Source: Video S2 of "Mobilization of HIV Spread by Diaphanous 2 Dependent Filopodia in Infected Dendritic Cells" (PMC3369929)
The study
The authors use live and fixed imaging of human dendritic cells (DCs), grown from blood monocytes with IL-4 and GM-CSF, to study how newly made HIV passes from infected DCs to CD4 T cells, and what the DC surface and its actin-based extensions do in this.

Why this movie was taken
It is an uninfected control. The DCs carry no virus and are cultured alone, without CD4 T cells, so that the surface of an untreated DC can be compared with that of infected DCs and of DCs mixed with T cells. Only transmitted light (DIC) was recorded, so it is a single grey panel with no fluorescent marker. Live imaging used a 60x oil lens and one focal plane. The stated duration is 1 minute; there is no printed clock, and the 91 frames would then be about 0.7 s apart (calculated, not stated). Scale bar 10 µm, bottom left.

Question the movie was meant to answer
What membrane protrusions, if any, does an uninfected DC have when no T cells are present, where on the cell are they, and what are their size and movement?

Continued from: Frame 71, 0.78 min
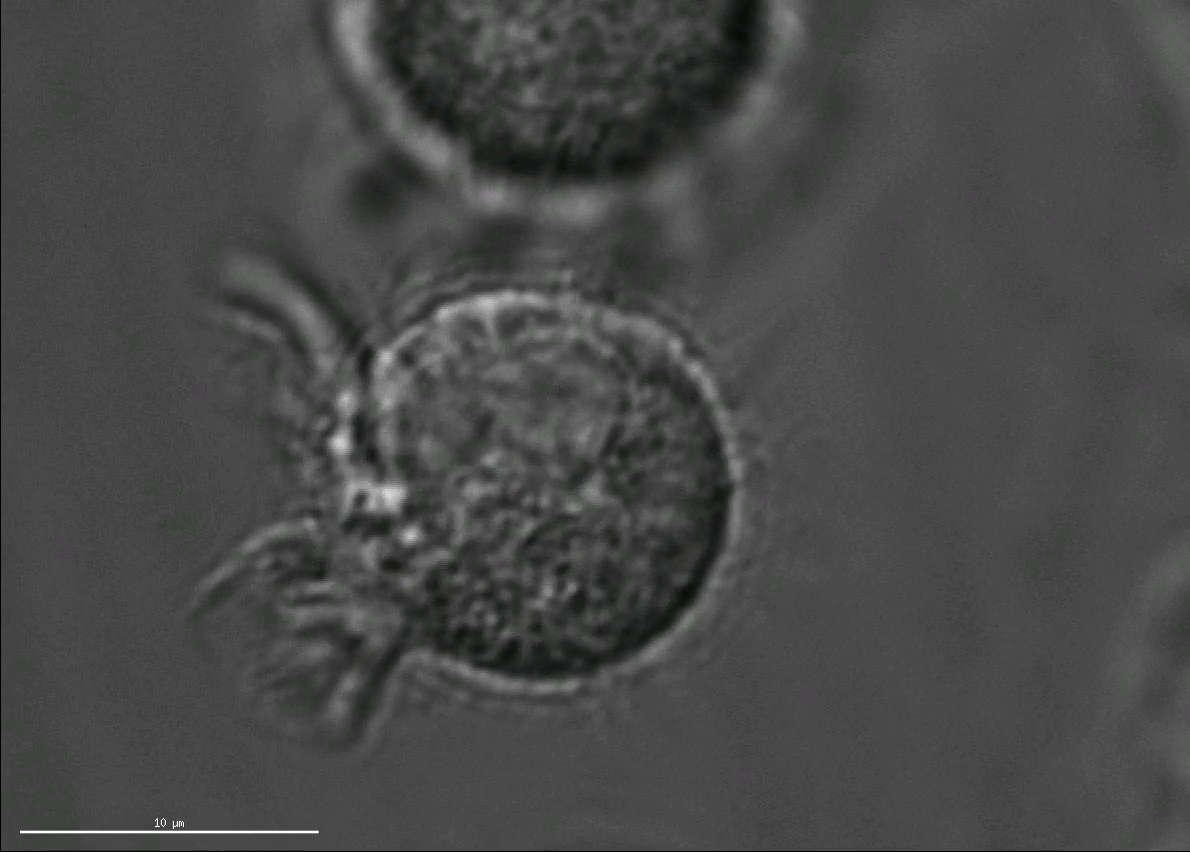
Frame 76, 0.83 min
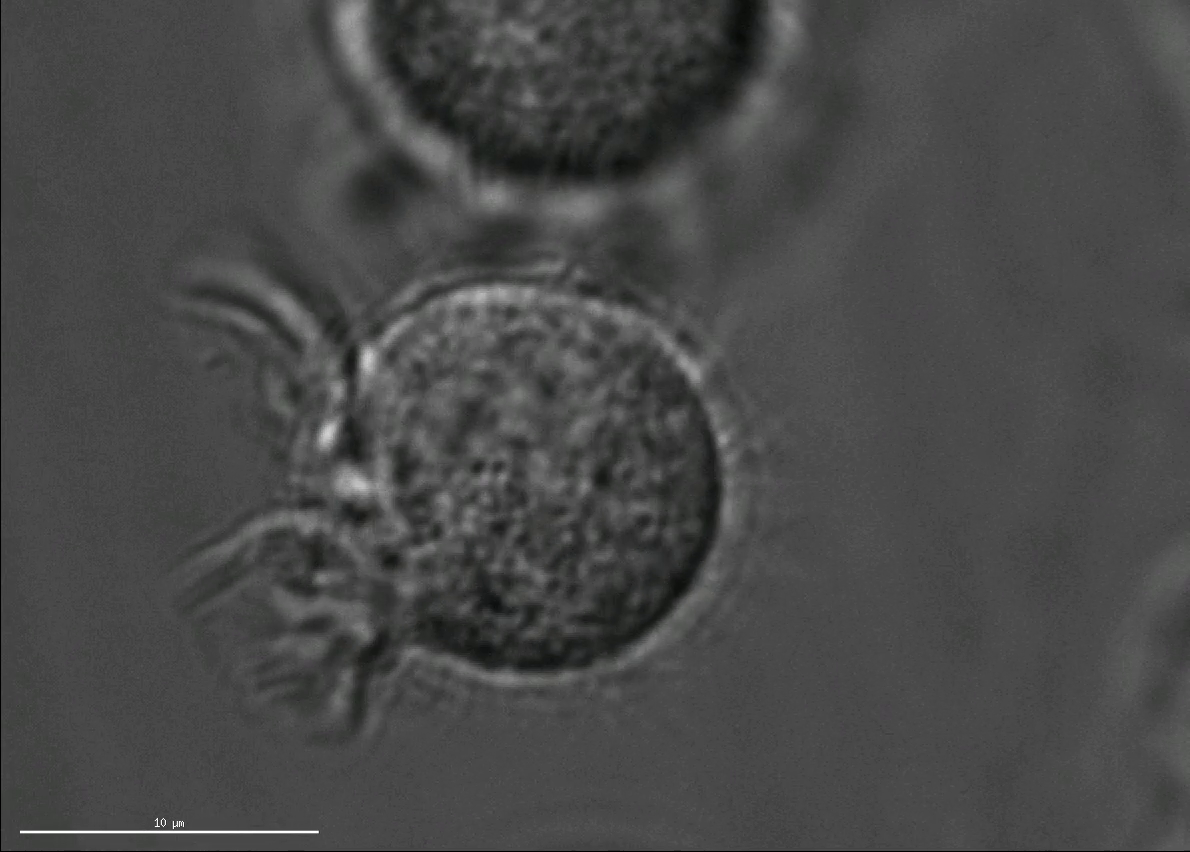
The dendritic cell's tilt continues and probably carries most of its nucleus out of the focal plane. Over about 3 s the presumed nuclear border persists, fades and then is lost, and fine granules spread across the formerly smooth area. A group of small, dark round bodies, possibly vesicles, becomes distinct near the centre. The outline moves only about 0.4 µm, toward the neighbour and the flank with the large protrusions, while the neighbour stays put, so tilt explains more than drift does.

The second process changes most. Its tip steadily moves outward by roughly 1 µm, its base only about 0.4 µm, and its reach now appears close to 6 µm. That is about 0.2 µm/s relative to its base, which growing actin sheets can reach (up to about 0.3 µm/s in PtK1 cells, PMC3086868), so speed does not separate growth from swinging into the plane. Its two parallel contours sharpen together, supporting a folded sheet or paired processes.

The broad process's upper edge arches with the advancing cell, but the tip of its lower stem stays put while its base moves on, so the stem turns relative to the body. It may be anchored or simply trailing. A small fold appears above the upper margin, through ruffling or refocusing, and short right-hand filopodia become clearer, probably through refocusing.

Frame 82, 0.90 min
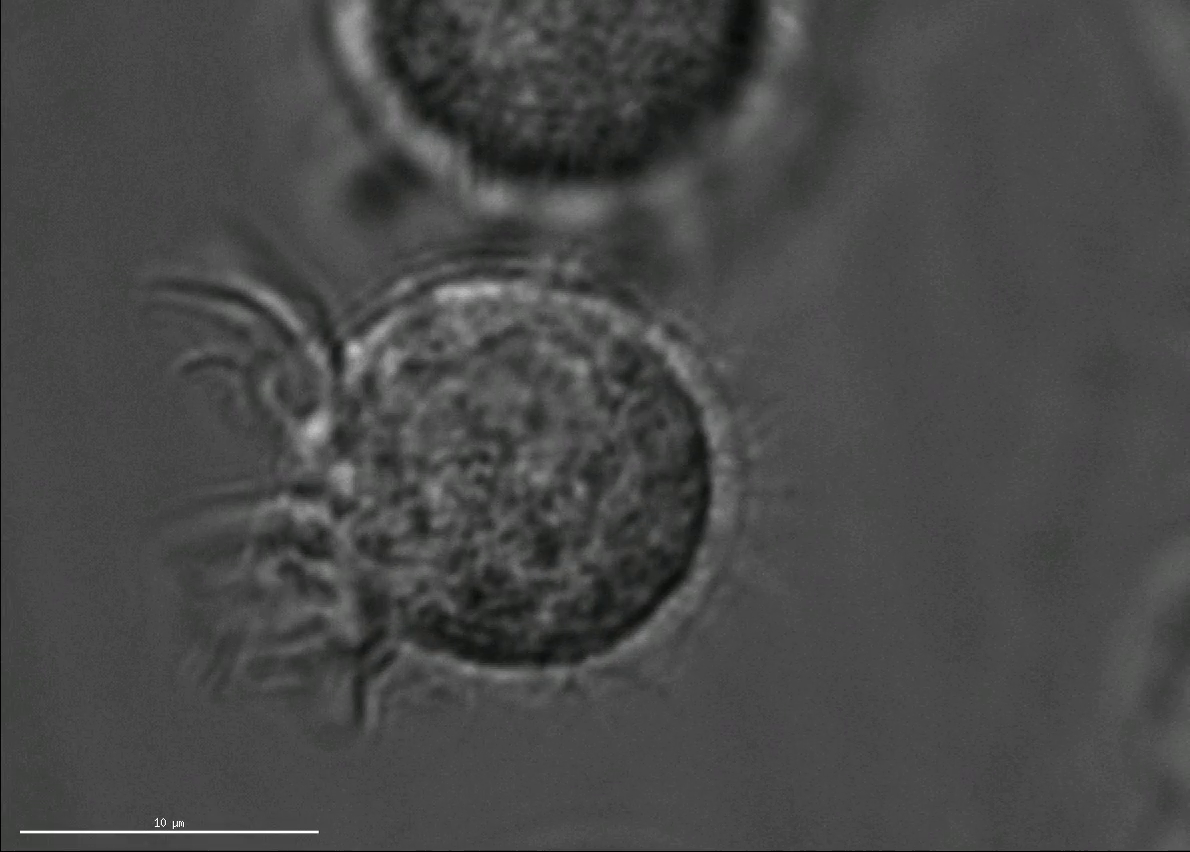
The dendritic cell keeps tilting, and its two large protrusions spread into several separate, thin elements, the best evidence so far that each is compound. The outline moves only about 0.3–0.4 µm, toward the neighbour and the protruding flank. The two contours of the second process separate into a long curved shaft, now reaching 6.5–7 µm, and a shorter hooked one beside a small loop at the base. Paired processes or the rims of a curled sheet would fit. Its tip gains about 1 µm, so extension remains possible.

The broad process's arch gradually gives way to a fan of ridges. The outer end of its upper edge appears about 2 µm higher, while the lower stem hardly moves. Rigid rotation alone cannot explain that; the actin-supported folds may be flexing, or a different pleat is coming into focus.

The presumed nuclear border reappears early and persists, so its loss in the last note was brief. Right-hand filopodia sharpen to about 2.5–3 µm, probably through refocusing.

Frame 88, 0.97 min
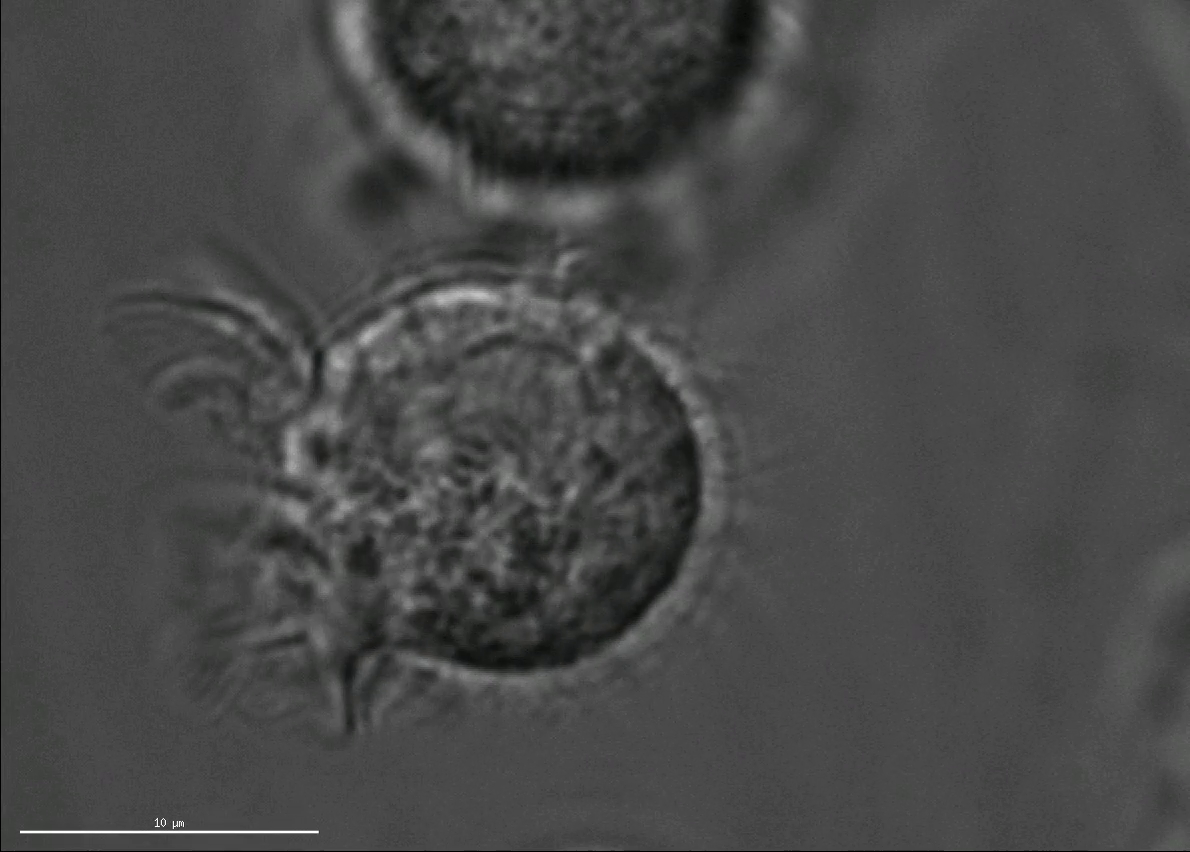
The dendritic cell is still tilting, and its organelles and nucleus now separate more clearly. Over about 4 s the presumed nuclear border sharpens into a cap beneath the upper margin, while coarse granules come into view below. A dark round body, possibly a vesicle, appears beside the left margin at the second process's base, and another follows lower down. The outline drifts only about 0.4 µm toward the protruding flank, and the neighbour stays put.

The second process's tip moves steadily outward by about 1.4 µm, its base about 0.6 µm, so it now reaches roughly 7 µm. Its hooked element opens into a broader arch as the basal loop fades, which better fits the rim of a curled sheet, though paired processes remain possible. Some extension cannot be excluded. The broad process's fan becomes blurred, arched folds without clear retraction, suggesting refocusing or flexing.

A forked projection about 1 µm long sharpens above the upper margin, by ruffling or refocusing. Short right-hand filopodia persist. Even without virus or T cells, this cell therefore carries both large, probably veil-like processes and fine filopodia.

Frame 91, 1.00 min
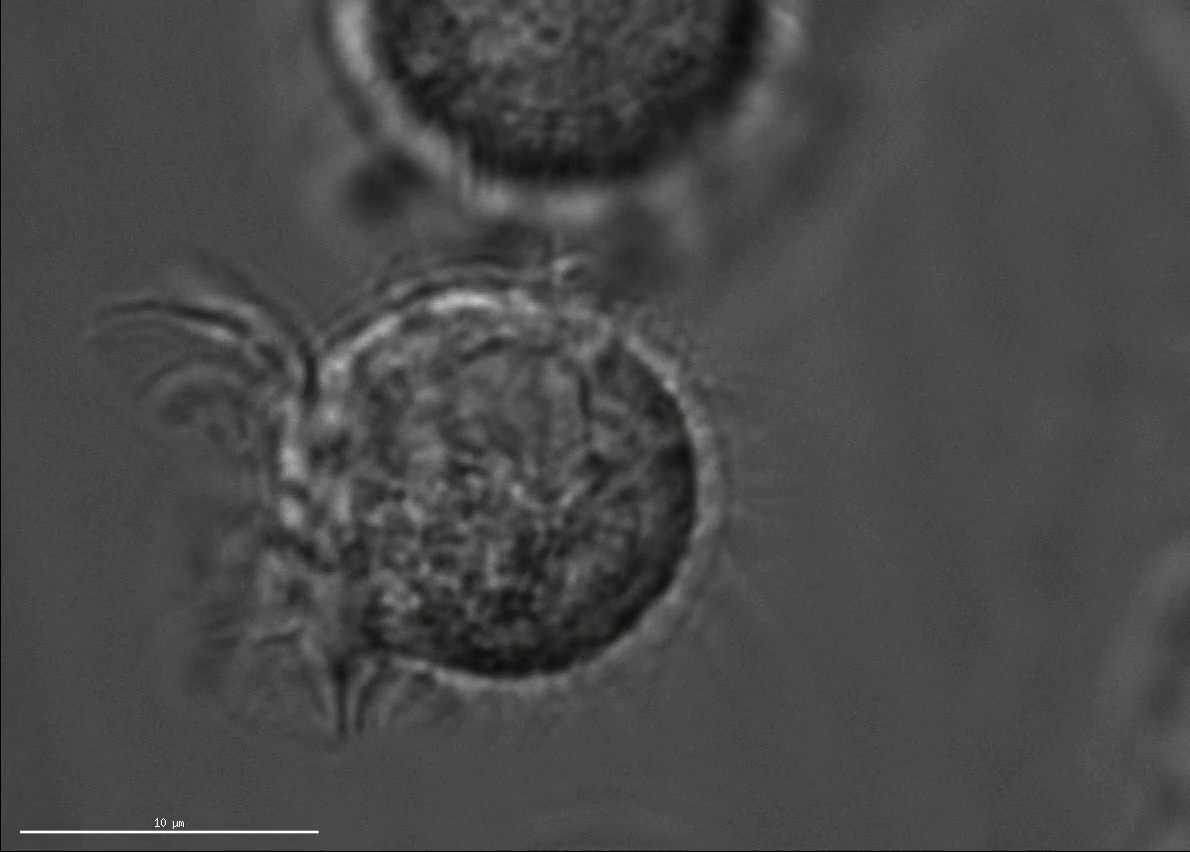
The dendritic cell ends the minute still tilting slowly, and most of this interval's surface change is carried by that tilt. Over about 2 s its outline shifts only about 0.2 µm toward the protruding flank and slightly away from its neighbour, which stays put. The presumed nuclear border sharpens down its right side, while the two dark round bodies near the left margin fade, as structures leaving the focal plane would.

The second process's tip moves outward about 0.6 µm, but its base also shifts a similar distance, mostly downward. Its reach therefore stays near 7–7.5 µm, so clear growth is not shown here. The broad process's ridges fade without measurable shortening of its lower stem, probably through defocus. Straight right-hand filopodia, about 2.5–3 µm long, become clearer.

This uninfected cell thus keeps large, probably veil-like processes on one flank and short filopodia elsewhere. How much of their motion is actin-driven remains unresolved without a marker or further focal planes.

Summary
A dendritic cell's cortex of actin under the membrane generally supports broad veils and thin filopodia, used for sampling and contact. This uninfected cell stays rounded, about 13–14 µm across, but carries a broad process on one flank and fine hairs elsewhere (0.00 min). By 0.32 min the broad process looks like a pleated veil and a second, blurred process has come into view above it. The second reaches about 5–6 µm by 0.61 min and 7–8 µm by 1.00 min, while turning to point more directly away from the cell, through growth, swinging into focus or both. A granule-poor area gains a curved border, probably the nucleus (0.74 and 1.00 min), so the cell probably tilts.

The cell also travels. Its rear margin moves about 4 µm toward the protruding flank: 1.2 µm by 0.32 min, 2.2 µm by 0.48 min, 3 µm by 0.78 min and 4.2 µm by 1.00 min, with only brief reversals of 0.4 µm or less. The neighbour moves no more than about 0.3 µm, mostly in another direction, so stage drift does not explain this. Net travel is therefore directional; slow crawling or passive rolling could produce it.

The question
Partly answered. Without virus or T cells, this cell has two kinds of protrusion. Large, probably veil-like processes occupy one flank: the broad one reaches about 5–6 µm and the second 7–8 µm (0.32, 0.48, 0.78 and 1.00 min). Short, straight filopodia, mostly 2–3 µm and occasionally about 4 µm, fringe the other margins (0.00, 0.68 and 1.00 min). In the same study's movie of an uninfected DC touching a T cell (Video S3), filopodia reach at least 8–9 µm; one cell each makes this a comparison to test, not a result. The large processes visibly change shape within tens of seconds. Filopodia appear and fade, but growth and retraction cannot be separated from focus. One focal plane hides the upper and lower surfaces, actin is unlabelled, and one cell cannot represent the population.

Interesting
1. The cell moves toward its large protrusions, about 4 µm in a minute. This could be front–rear polarity with veils leading, or rolling and flow, although a still neighbour argues against strong flow if it is equally loose. The direction is fairly certain, the cause is not. Track many cells with and without Arp2/3 or myosin II inhibitors, beside inert beads to detect flow.

2. The broad process's lower tip stays within about 0.6 µm from 0.48 to 1.00 min while the body advances about 2 µm, and its stem turns by roughly 45° relative to the cell. Rigid turning in the focal plane cannot do this. The tip may be anchored to the substrate, though different folds may be in focus. Confidence is moderate for the pivot, low for adhesion. Image labelled membrane near the glass by TIRF or interference reflection, on adhesive and non-adhesive surfaces.

3. Veil-like protrusions are described as a feature of maturing DCs, which raise the actin bundler fascin from very low levels (PMC10378208), yet this untreated cell already seems to have them. It may have begun to mature, or these may be ruffles that do not need fascin. Confidence is low. Stain imaged cells for fascin and CD83, and compare veils with and without fascin knockdown. The trailing hairs are less puzzling: one hair's tip swept about 2 µm within a few seconds (0.64–0.69 min), so that hair at least is not a fixed retraction fibre.

